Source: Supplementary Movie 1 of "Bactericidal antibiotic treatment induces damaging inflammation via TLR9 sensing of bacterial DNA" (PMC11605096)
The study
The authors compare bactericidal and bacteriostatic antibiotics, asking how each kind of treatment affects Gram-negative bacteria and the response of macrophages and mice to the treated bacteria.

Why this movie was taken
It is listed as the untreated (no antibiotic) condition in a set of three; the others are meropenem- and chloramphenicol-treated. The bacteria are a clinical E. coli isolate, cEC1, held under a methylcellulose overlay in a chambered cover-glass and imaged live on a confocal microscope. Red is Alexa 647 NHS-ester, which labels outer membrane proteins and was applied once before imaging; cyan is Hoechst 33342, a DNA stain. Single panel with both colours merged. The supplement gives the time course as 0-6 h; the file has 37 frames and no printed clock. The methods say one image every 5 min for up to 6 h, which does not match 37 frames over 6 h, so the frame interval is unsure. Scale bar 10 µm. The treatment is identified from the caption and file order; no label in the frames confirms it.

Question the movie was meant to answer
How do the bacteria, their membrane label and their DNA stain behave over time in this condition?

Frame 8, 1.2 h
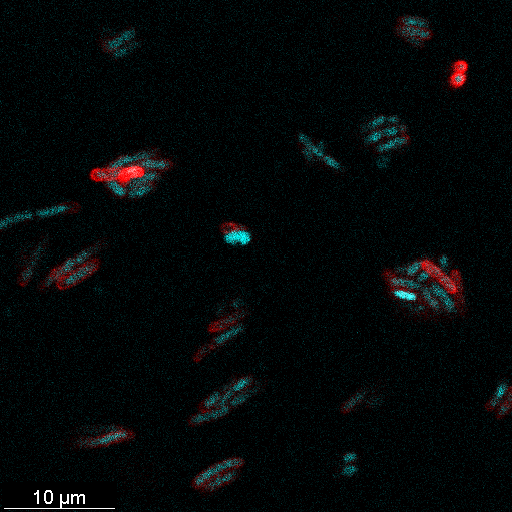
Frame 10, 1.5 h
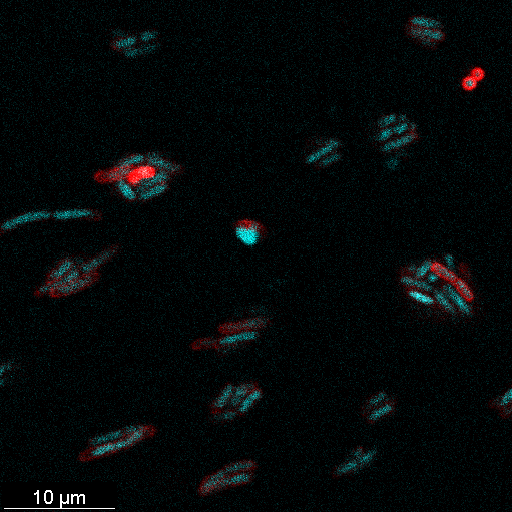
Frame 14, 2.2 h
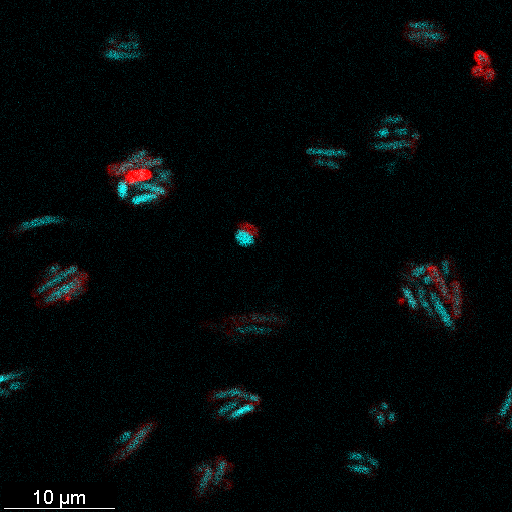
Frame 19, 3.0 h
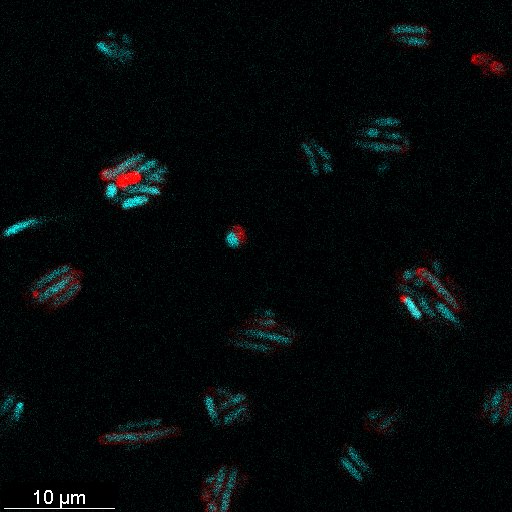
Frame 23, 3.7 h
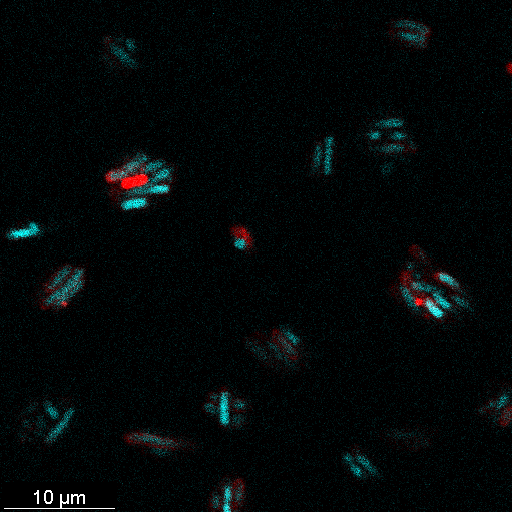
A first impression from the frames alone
The DNA mass shrinks over hours while the labelled envelope changes from a compact cap to a long curved strip. Frames: from 1.2 to about 4.7 h the Hoechst mass gets smaller and dimmer until only a speck is left. Over the same period the labelled cap becomes a curved strip about 3 µm long and keeps its label. Neighbours gain Hoechst meanwhile, so bleaching is a poor explanation. Inference: a folded sacculus with its outer membrane may spring back open as the extruded contents disappear, leaving a ghost near the size of one sister cell. Slow DNA loss suggests leakage or nuclease digestion rather than a single burst. An upright remnant tipping flat would also lengthen the strip without any unfolding.

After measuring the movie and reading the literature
A burst bacterium's DNA shrinks; its shell lengthens
In one E. coli cell that suddenly collapsed in the untreated movie, the DNA-stained mass shrank to a speck over about three and a half hours while the labelled shell beside it went from a short cap to a gently curved strip, but a single optical plane cannot tell whether the shell unfolded or mostly tipped flat.

This rests on one collapsed body in one movie, and the decisive test, a z-stack over time, cannot be run on these files.

In the untreated movie a long, two-nucleoid E. coli cell brightens in Hoechst and, between frames 7 and 8, collapses from about 6-7 um to a body about 2.5 um across, stained DNA on one side and labelled outer membrane as a cap on the other. The reader's observation of what follows is confirmed.

The stained mass shrinks from 3.75 um2 at 1.5 h to 0.16 um2 by 5 h, with a pause near 2.5-3 h. Leaving focus is disfavoured: a simulated sphere remains about 0.8-1.1 um wide as it fades, whereas the real spot narrows to about 0.5 um while still visible. Bleaching should dim rather than narrow, and a bright neighbour keeps its area and brightens. Against this, a bright chloramphenicol cell loses half its Hoechst in 6 h, and two of nine other bright tracks in this movie also shrink by more than half. I conclude that most of the mass was probably lost. Leakage, decompaction and digestion are untested.

The envelope image also changes: arc length is about 2 um until roughly 3.2 h and 3.2-3.6 um after 4.7 h, at nearly constant width and without going back. The lengthening holds at five thresholds. In-slice red rises about 1.4-fold while Alexa is nearly stable in chloramphenicol cells, so label entered the optical plane. Pure in-plane unfolding does not predict that. A simulated bent rod tipped by about 45 degrees reproduces the length change, but gives 10-15% too little label and depends on a broad optical section. Tipping is therefore the simpler, slightly favoured account; opening in three dimensions, alone or with tipping, remains possible. That DNA loss drives the lengthening is not shown: half the signal had gone before the strip grew.

The sequence does not repeat. In the meropenem movie none of three followed bodies changed from cap to strip, and no collapse was seen with chloramphenicol.

The paper shows this very body, unremarked, in Fig. S8A, while its text describes untreated cells as replicating. The nearest opened paper reports peptide-induced expulsion of DNA into blebs that, with the cell remnant, stay stable for 24 h. DNA extrusion and ghosts are known; what remains new is one case of slow disappearance with later lengthening of the remnant's image.

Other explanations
1. DNA mass drifts out of focus. Against: too narrow for its brightness; the ghost stays in focus. About 12%.
2. Hoechst bleaching or dye loss as main cause. For: a chloramphenicol cell halves in 6 h; two of nine other bright tracks also shrink. Against: bleaching should dim rather than narrow; a neighbour brightens at constant area. About 8%.
3. Tilted remnant settles flat. For: in-slice red rises 1.4-fold without red gain elsewhere, and the body wobbles. Simulated tilt of a bent rod by about 45 degrees with a broad optical section (axial sigma 0.6 um) gives early/late length 0.56-0.61, total 0.60-0.63, mean 0.94-1.01; observed 0.56, 0.71, 1.11. Against: the simulated total and mean are 10-15% too low, and a thinner section (sigma 0.35 um) fits worse; late frames never return to the short form, though settling is also one-way. About 50%.
4. Folded sacculus springs open as contents vanish. For: DNA loss first, lengthening later, one-way. Strip holds about 76% of the pre-collapse in-slice red in about half the length, compatible with doubled material but also with a flattened envelope fitting the slice better. Against: purely in-plane unfolding should conserve in-slice red and not lengthen the arc; both rose. Meropenem remnants did not re-lengthen (0 of 3). About 25% alone, plus part of a mixture.
5. Strip is only one sister's envelope. No second sister is seen leaving in frame 8; out-of-plane loss cannot be excluded.

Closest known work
Nearest opened paper: PMC6737244 (keyword passages), mainly V. cholerae treated with a cathelicidin peptide. Same: cells shorten, DNA is expelled into membrane-bound blebs at sites of peptidoglycan turnover. Differs: peptide-treated, and bleb and cell remnant stayed stable after 24 h. What is left as new: in one cell with no drug added, the stained mass disappears over hours and the remnant's image later lengthens.
PMC8372035 (opened, keyword passages): model and imaging of membrane bulging and lysis under beta-lactams in E. coli. Passages read do not follow the ghost or its DNA.
PMC11605096 (source, opened): drug-induced DNA leakage; this body appears in Fig. S8A.
Not opened, seen only as search hits: PMC11612287 (complement swelling and killing), PMC8289217 (explosive lysis and vesicles).
All ten searches were used. None of the titles and openings returned describes a lysed ghost re-lengthening as its ejected DNA vanishes; the search covers only titles and abstracts of open papers.

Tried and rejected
Focus loss of the DNA mass: simulated, disfavoured. Alexa bleaching: rejected with chloramphenicol cells. Pure in-plane straightening: arc length and in-slice red both rise, so rejected as sole cause. Threshold artefact for strip length: rejected. Pure tilting: simulated, fits roughly but not exactly, so kept. First size calibration (0.122 um/px) was wrong and replaced. First dead-cell control returned nothing because of a wrong box; redone in a check, leaving out frames merged with neighbours. A check search returned mostly dim tracks and fading meropenem bodies.

